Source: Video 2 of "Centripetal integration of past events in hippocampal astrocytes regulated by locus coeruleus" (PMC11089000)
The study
The authors use two-photon microscopy through an implanted cannula window to film calcium in astrocytes of hippocampal area CA1 in awake, head-fixed adult mice that are free to run on a treadmill for water rewards. They relate astrocyte activity to behaviour and neuronal activity.

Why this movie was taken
To record astrocytes at different depths of CA1. A virus with a GFAP promoter makes astrocytes express the calcium sensor GCaMP6s (greyscale, brighter when calcium rises); a few interneurons can also be labelled. A tunable lens switches focus quickly, so three planes about 70 to 80 µm apart are filmed almost simultaneously. Left: stratum oriens; middle: stratum pyramidale (the pyramidal cell layer); right: stratum radiatum. The original field of each plane is 200 × 200 µm, at 10.29 Hz, shown at 12× speed. The movie was denoised with a deep network (DeepInterpolation). Recording is in 140-s segments with short breaks; time and segment number are printed. No drug or stimulus is mentioned for this movie.

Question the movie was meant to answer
How does astrocyte calcium change over time in each layer, and how does activity in the three layers compare?

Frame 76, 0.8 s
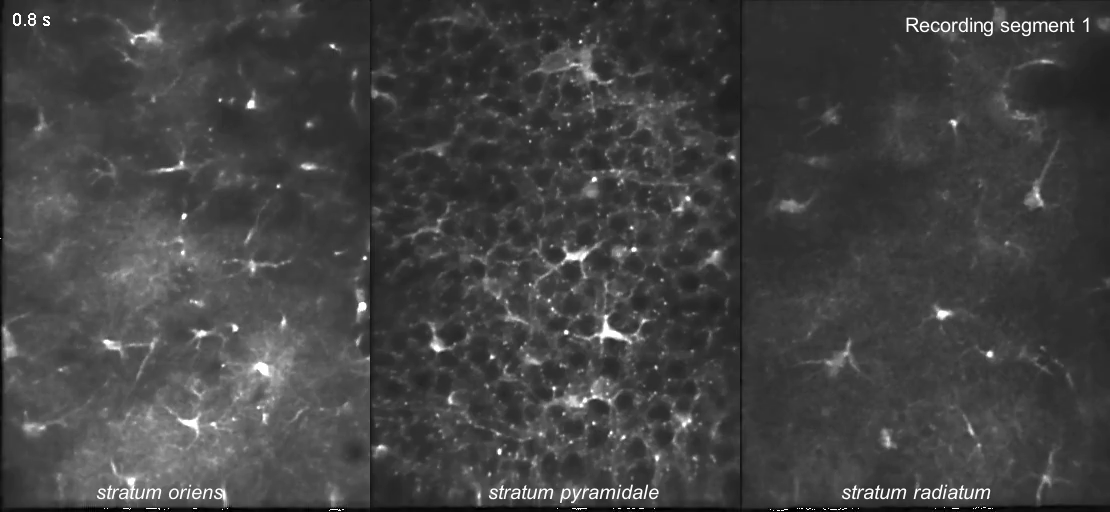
Astrocytes of hippocampal CA1 tile the tissue in all three layers, each with a small soma, a few thick branches and a cloud of leaflets too fine to resolve, which contact synapses, while endfeet wrap blood vessels. In stratum pyramidale their processes thread between the tightly packed pyramidal cell bodies, which lack GCaMP6s and stand out as a honeycomb of dark holes. In oriens and radiatum, the layers of basal and apical dendrites, somata and branches sit in hazy neuropil, and in radiatum one curved process borders a dark, probably vascular space. The large, smooth-bodied cell in the pyramidal layer could be one of the labelled interneurons.

In other work, astrocyte calcium rises over seconds, largely through Gq-coupled receptors and IP3-triggered release from the endoplasmic reticulum, often after noradrenaline release during arousal or running. It can stay in a few processes, reach the soma, or spread through gap-junction-coupled neighbours. Filming three depths together tests whether the layers share such events.

The network is probably near rest now: no layer is uniformly bright. One astrocyte in oriens has a bright soma within a glowing territory, and another diffuse patch lies nearby, possibly local calcium elevations. A single frame cannot separate these from stronger sensor expression.

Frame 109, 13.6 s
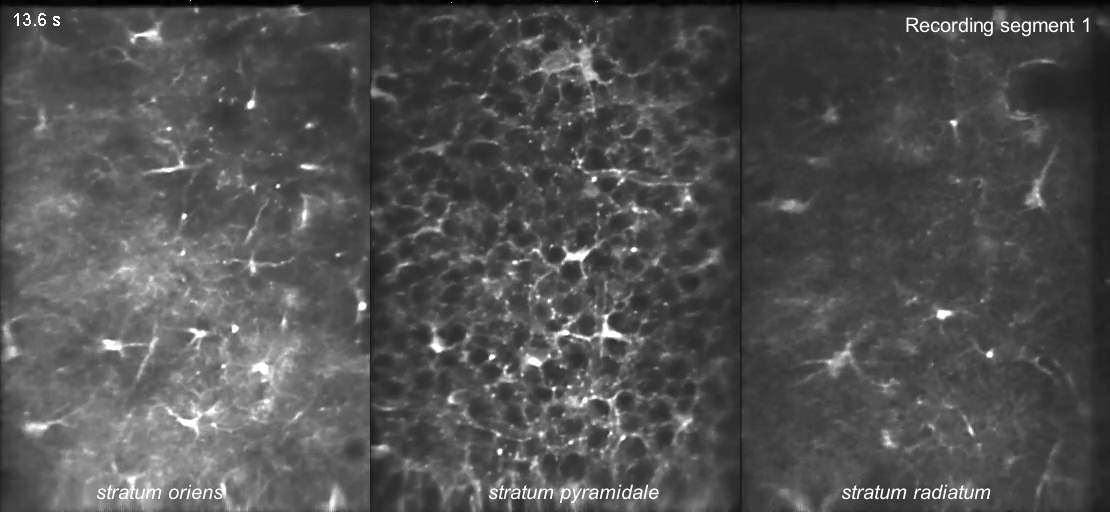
The astrocytes move from scattered, local activity toward a calcium rise shared by many cells, first in fine processes. Until about 7 s the layers stay quiet, apart from one soma in stratum pyramidale that flares near 5 s, fades and is bright again by 13.6 s. The large smooth-bodied cell brightens with its first flare, so this soma may be a labelled interneuron, or move through focus, rather than show astrocyte calcium. From about 9 s, branches and hazy leaflets brighten across several territories in oriens, while astrocyte processes around the pyramidal cell bodies sharpen into a continuous mesh. Radiatum joins within the same seconds: its dim neuropil brightens along with the branches of one astrocyte, by a smaller absolute amount.

Most somata change little, so calcium is probably rising mainly in the processes, where receptors meet transmitter. In cortical astrocytes, running also raises calcium in distal processes before somata (PMC10278990). The near-simultaneous start in three layers suits a common input such as noradrenaline at the onset of running, though behaviour is not shown. A slight focus shift may add to the last step. The glowing oriens astrocyte does not lead this rise: its territory stays lit, then blends into brighter surroundings.

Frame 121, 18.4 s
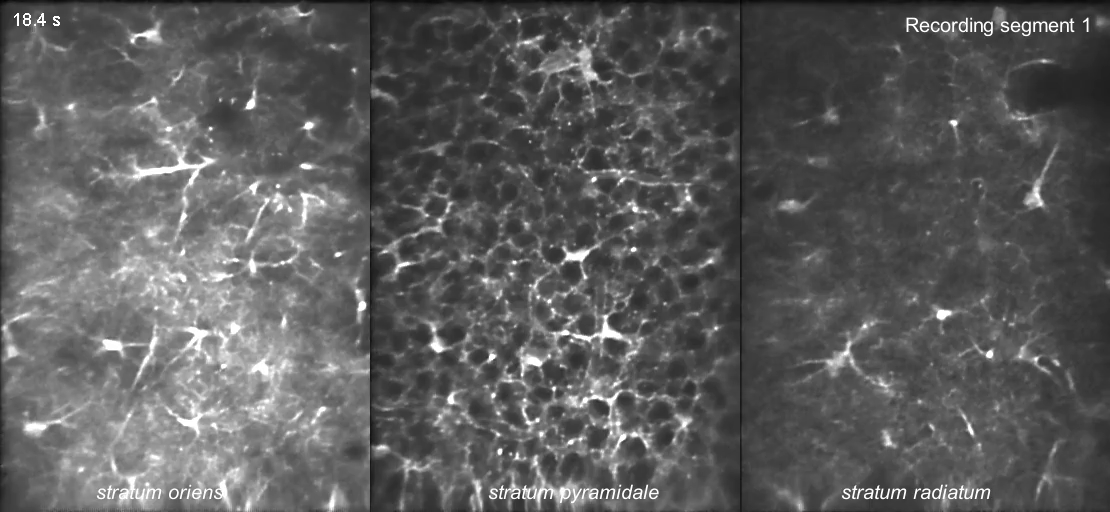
The shared calcium rise continues to grow in all three layers, with the strongest change now along the main branches of a few astrocytes. In oriens, one thick process brightens gradually from about 15 s, and a branch running down from it joins up from separate spots into a continuous line by 16 s. Nearby processes follow by 17 to 18 s, including a loop beside a small astrocyte, while the hazy leaflets across the middle and bottom of the field keep brightening. These thick branches start several seconds after the leaflets, as expected if calcium spreads from fine processes into larger ones or needs more summed signal there, helped by IP3-driven release from stores.

In stratum pyramidale, the mesh goes on strengthening over most of the layer, most visibly in one cluster of processes around its pyramidal cell bodies. Radiatum keeps pace in relative terms although it stays much dimmer: one astrocyte's branches and a few other processes brighten together with its neuropil.

Some outlines appear where only dots were visible, so a small focus shift probably contributes, and not every new branch is a calcium event.

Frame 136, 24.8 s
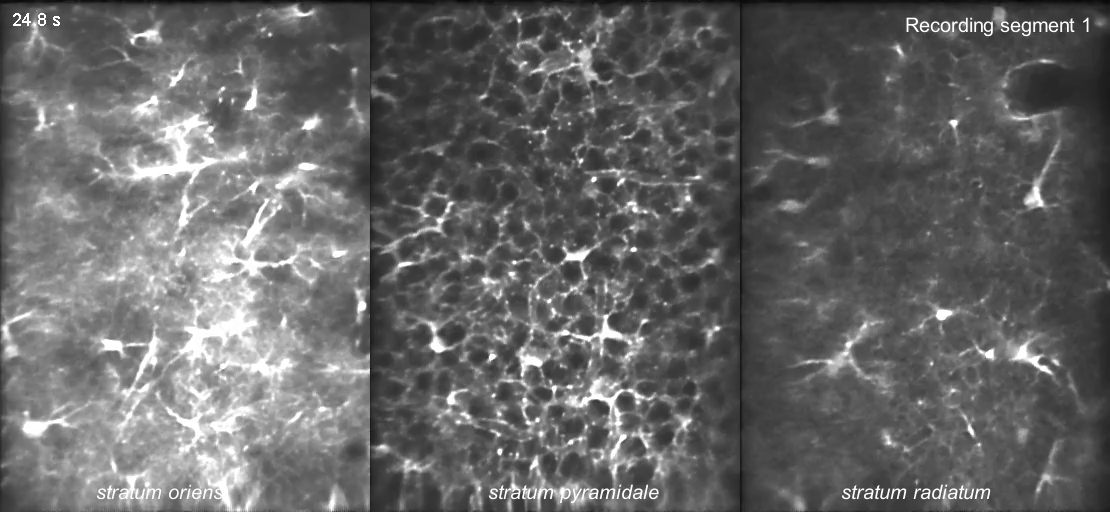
Calcium in the oriens astrocytes climbs to its peak and now fills branches and, in at least one cell, the whole central region. The thick process lit earlier recruits its side branches by about 21.6 s and keeps widening and brightening to 24.8 s. A neighbouring process strengthens from about 20 s into two parallel bright lines, perhaps endfeet flanking a capillary. From 22 to 25 s another astrocyte and the leaflets around it brighten together, as if enough local signals had summed to trigger wider store release. Some oriens territory stays dim, so recruitment is incomplete.

Oriens does not rise alone. The pyramidal-layer mesh and the radiatum neuropil also keep brightening, more slowly, and all three layers crest together near 24 to 25 s, which strengthens the case for a common drive. In radiatum, two astrocytes fill their branches, and one of them its soma, to about the same peak time as the thick oriens processes.

Vanishing puncta in oriens and a fuller outline around the radiatum vessel suggest that focus is still drifting.

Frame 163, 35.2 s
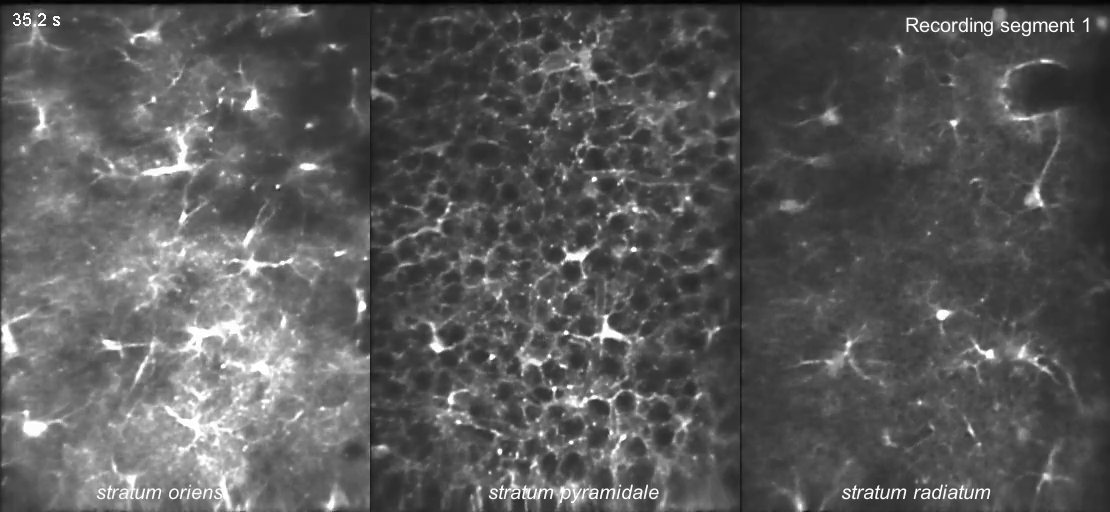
The astrocytes are now clearing calcium, so the shared rise is ending, unevenly. Oriens holds near its peak until about 26 s, then fades steadily from about 28 s. The thick process thins and loses its side branches, the paired lines dim to faint outlines, and the haze around them darkens first. Leaflets of the astrocytes near the bottom of the field stay bright, with a fairly sharp border against the darkened tissue by 33 to 35 s. That border may follow individual astrocyte territories, each recovering at its own pace.

The pyramidal-layer mesh and the radiatum branches also fade, though less because they had risen less, while several somata stay bright, probably partly from strong sensor expression.

The common drive has probably waned, letting SERCA pumps refill the stores and membrane pumps export calcium. A decline lasting close to 10 s is slower than GCaMP6s decay alone would explain. Focus drift could remove some fine branches, but not darken whole territories this unevenly.

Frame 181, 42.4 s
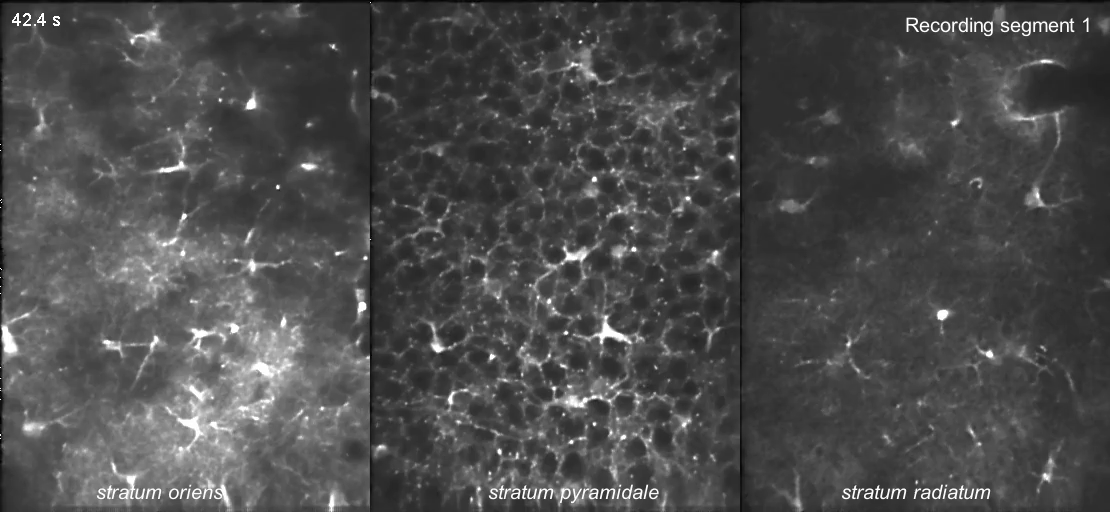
The oriens astrocytes keep lowering their calcium, slowly and without a sudden drop, which leaves leaflet activity in a few separate territories. The thick process shrinks to a short segment, the star-shaped astrocyte in mid-field loses its outer arms, and the large branched cell below it breaks into spots. Hazy patches around and below them dim but remain visible, each probably the size of one or a few astrocyte domains. Here branches fade while leaflets persist, so the haze does not always clear first, as my last note implied.

The pyramidal mesh and radiatum branches also weaken. One diffuse patch in radiatum, away from the vessel, stands out by 42.4 s because it holds nearly its earlier signal while its surroundings clear, so it probably marks an astrocyte domain that recovers slowly, and not a new event. A small hazy area of the pyramidal layer is slightly brighter around 36 to 38 s, perhaps a local event driven by nearby synapses or spontaneous store release. Some movement or focus change around 37.6 s makes such faint gains, and the loss of thin branches, less certain.

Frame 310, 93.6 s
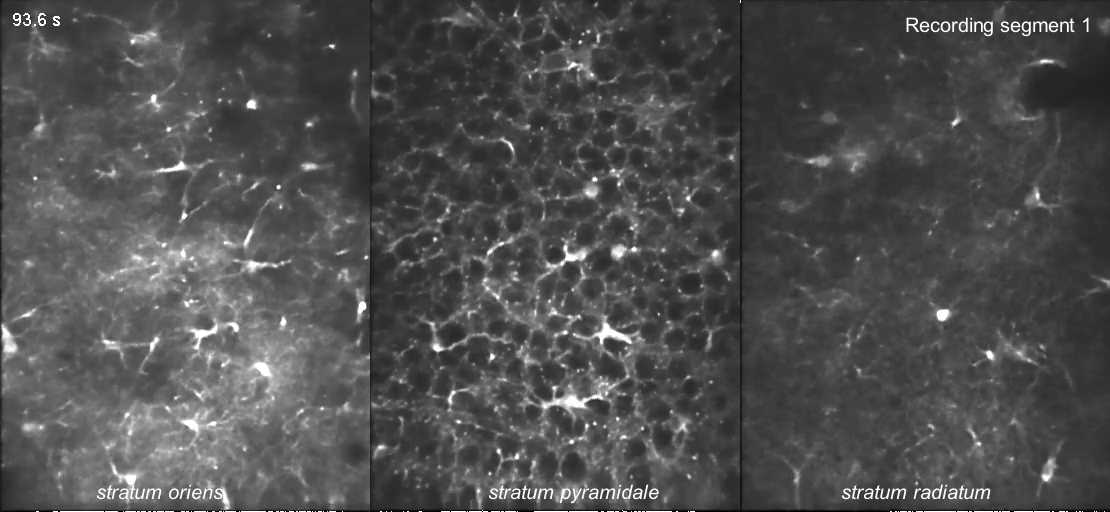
The astrocytes finish recovering and then begin a second, gradual rise, so this interval holds a trough rather than a steady decline. In oriens, calcium reaches its low between about 60 and 68 s. By then most leaflets have dimmed, while one astrocyte keeps a bright soma inside a radiating halo of fine processes about one cell domain wide. A neighbouring process lights near 60 s and is dim again by 68 s, a local event that does not spread.

From about 72 s, oriens processes and leaflets brighten again, first in patches and by 93.6 s across the middle territories, where the halo partly merges into its surroundings. The pyramidal mesh and the dim radiatum neuropil start within the same few seconds, and a curved process in the pyramidal layer is newly bright by 93.6 s. Radiatum adds a local event: leaflets beside one soma flare from about 84 s, peak near 90 s at twice their resting signal and are already fading by 93.6 s.

Refilled stores would permit this second rise, and renewed neuromodulator input may drive it. The radiatum vessel outline changes too, so a focus shift probably contributes to some newly visible branches.

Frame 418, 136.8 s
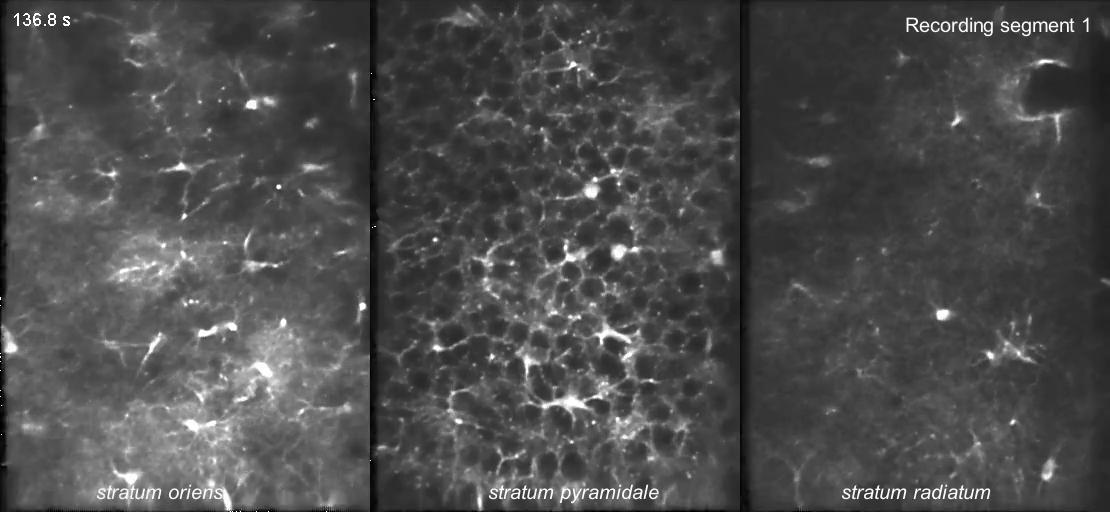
The second shared calcium rise crests near 109 s in all three layers, sags by about 116 s, swells again at about 121 to 125 s and then fades, while territories recover separately. In oriens, leaflets of neighbouring astrocytes fill in between 93.6 and 108 s, and a long process lights along its length, then fades by 116 s. One mid-field territory keeps a dense tuft of bright fine branches to 136.8 s, and the haloed astrocyte also stays lit as the tissue between them darkens. The two swells appear in every layer, which suggests repeated common input, while local store release or synaptic activity sets how long each cell stays active. The thick oriens processes that filled in the first rise barely respond, as if this drive were too weak to engage them.

In stratum pyramidale, the mesh and one soma brighten by 108 s. The soma dims and is bright again at 122 to 130 s, flickering with the large smooth cell, so it may be an interneuron or a focus effect. In radiatum, one astrocyte's branches and a separate cluster of processes join in at about 108 s, and the cluster fades by 130 s.

A focus shift before 136.8 s probably explains the lost outline of the large pyramidal-layer cell and the fuller radiatum vessel.

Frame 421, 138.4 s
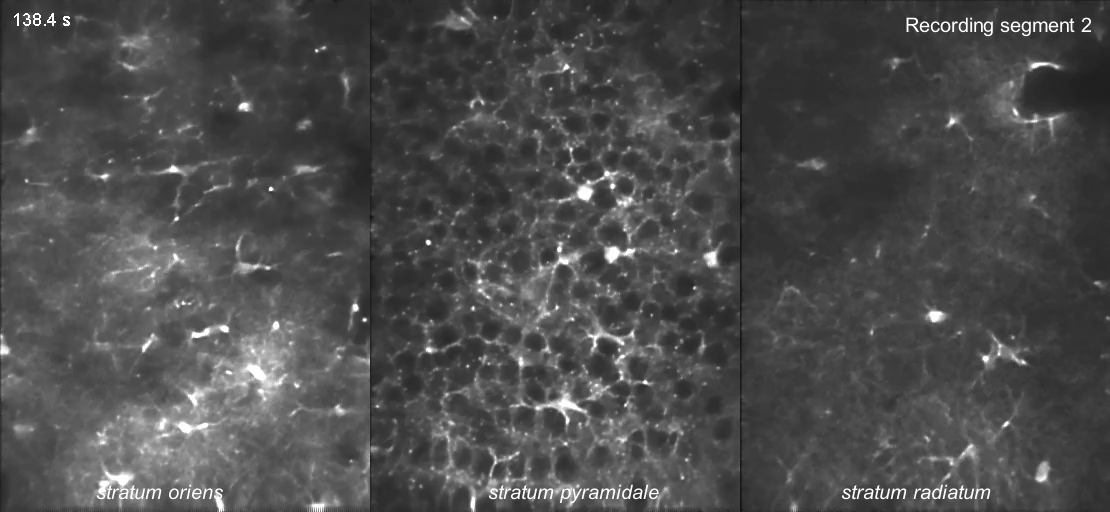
The astrocytes hold nearly the same calcium pattern until 137.6 s, and the new pattern at 138.4 s belongs to the next recording segment. The length of the break is not shown and the printed clock may not count it, so this step should not be read as a sub-second calcium change.

Across the break, the mid-field oriens territory has lost much of its dense tuft, leaving one thin branch in weaker haze, which fits a cell that finished recovering while unrecorded. The haloed astrocyte and the leaflets near the bottom of oriens stay bright. The halo has been visible at every phase so far, even in the trough near 64 s, but it brightened strongly in both shared rises, so it probably combines strong sensor expression or a high resting calcium with real calcium changes.

In stratum pyramidale the mesh is thinner and a thick process is gone, while three compact somata stay bright. In radiatum, different branches appear around the same somata. All three planes have shifted slightly, so a new focal depth probably explains much of this.

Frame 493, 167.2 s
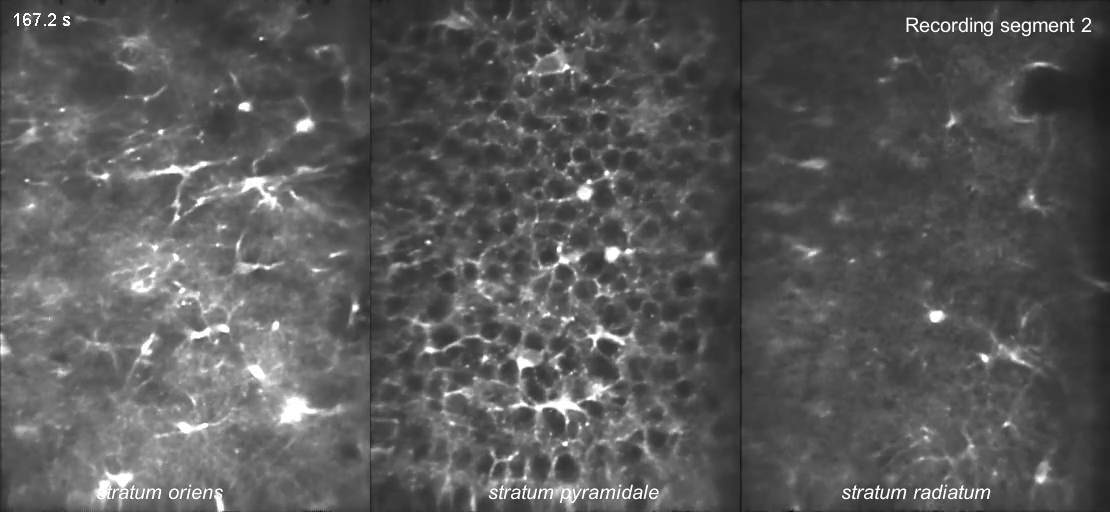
The astrocytes first keep lowering their calcium, then enter a third shared rise within about 10 s. Until about 153 s, leaflets near the bottom of oriens and around the haloed astrocyte dim gradually.

Recruitment starts locally: fine processes in mid-oriens and one spot in the pyramidal mesh brighten by 157.6 s. Around 160 to 162 s an astrocyte in lower oriens lights within about 3 s to a very bright, compact body, before its neighbours. By 167.2 s another fills its centre and radiating branches while leaflets between territories brighten. The pyramidal mesh and the radiatum neuropil climb over exactly the same seconds as oriens, reaching half their rise near 165 to 166 s in all three layers, although radiatum stays dim and few of its branches stand out yet. Such synchrony fits a strong common input, such as noradrenaline with running, while the early lower-oriens cell may have released its stores on local input first.

Focus also shifts from about 165 s: the large pyramidal-layer cell reappears, bright puncta vanish and the radiatum vessel's rim changes. Some sudden somata may therefore have moved into view, but the broad brightening of leaflets suggests a real rise.

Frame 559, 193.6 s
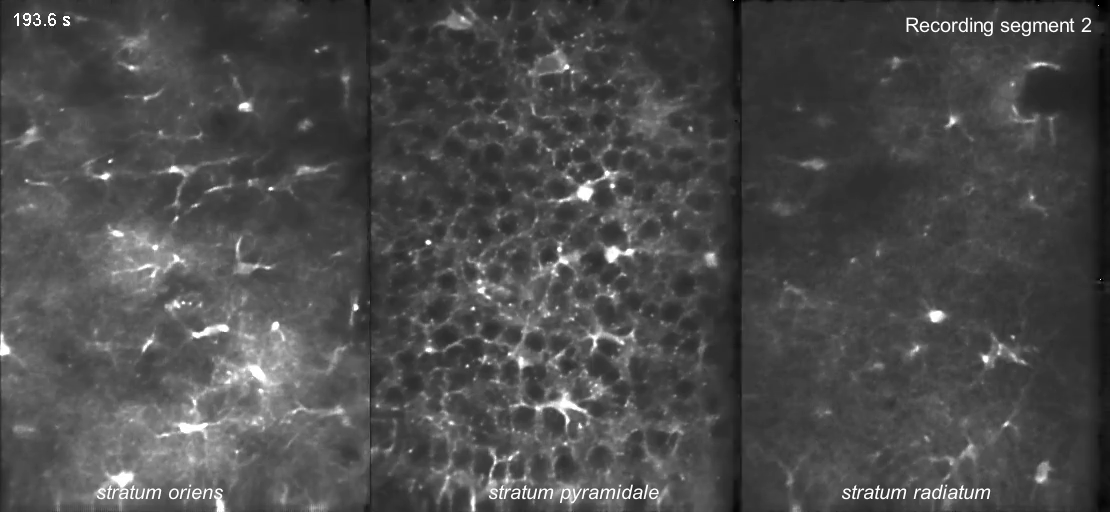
The third shared calcium rise peaks at about 173 s in all three layers, then astrocytes clear it at different rates. In oriens, thick branches and leaflets fill with signal together, and the radiating astrocyte is brightest near 174 s, then loses half its signal smoothly by 180 s. The astrocyte with the looped process peaks slightly later and fades slowly. The very bright lower-oriens cell holds its peak to about 172 s and decays over some 20 s, still well above rest at 176 s, so it behaves like a calcium event and not a cell that merely slipped out of focus. By 193.6 s the upper oriens leaflets are dark, while two territories, in mid-oriens and below it, keep glowing haze, probably sustained by local store release or synaptic input.

The pyramidal mesh peaks near 173 s and thins, although one astrocyte gains processes around its bright soma and keeps them. Radiatum rises and falls with the other layers. Its neuropil leads, and one astrocyte then fills its soma and branches in step with the thick oriens processes, peaking near 174 s and fading by 189.6 s.

The curved process beside the radiatum vessel appears at about 170 s and is gone by 175 s, so a brief focus shift probably alters some fine branches.

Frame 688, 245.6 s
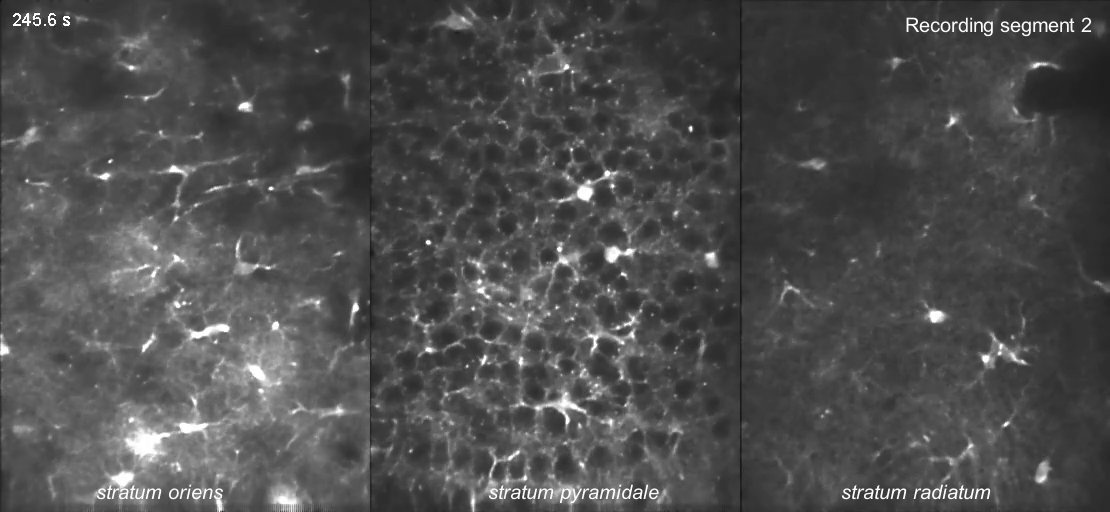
The astrocytes now work mostly locally, with bursts in separate cells and no strong shared rise. In lower oriens, a compact, very bright burst grows from about 195 s on a short branch beside one astrocyte's soma, peaks near 202 s, shrinks through 228 s and leaves only the thin branch by 236.8 s. Another burst at the layer's lower edge peaks by 237 s, and a third, fuzzy-edged one flares within about 4 s, near 240 s, at the end of a different process of the first astrocyte and is already declining at 245.6 s. That cell's soma and nearby branches stay equally sharp, so focus alone is an unlikely cause. Local synaptic input or IP3-driven store release probably drives these bursts, and calcium uptake and buffering may confine them.

Stratum pyramidale has the largest event: in the upper right part of its field, processes and haze around many pyramidal cell bodies light together from about 211 s, peak at 214 s and fade over 20 s, with a sharp border, as if one astrocyte domain, or a few, had fired. Around 213 to 228 s the other mesh, upper-oriens processes and lower-radiatum branches also brighten slightly, perhaps a weak common drive. The mid-oriens territory slowly loses contrast, while the haloed astrocyte stays lit.

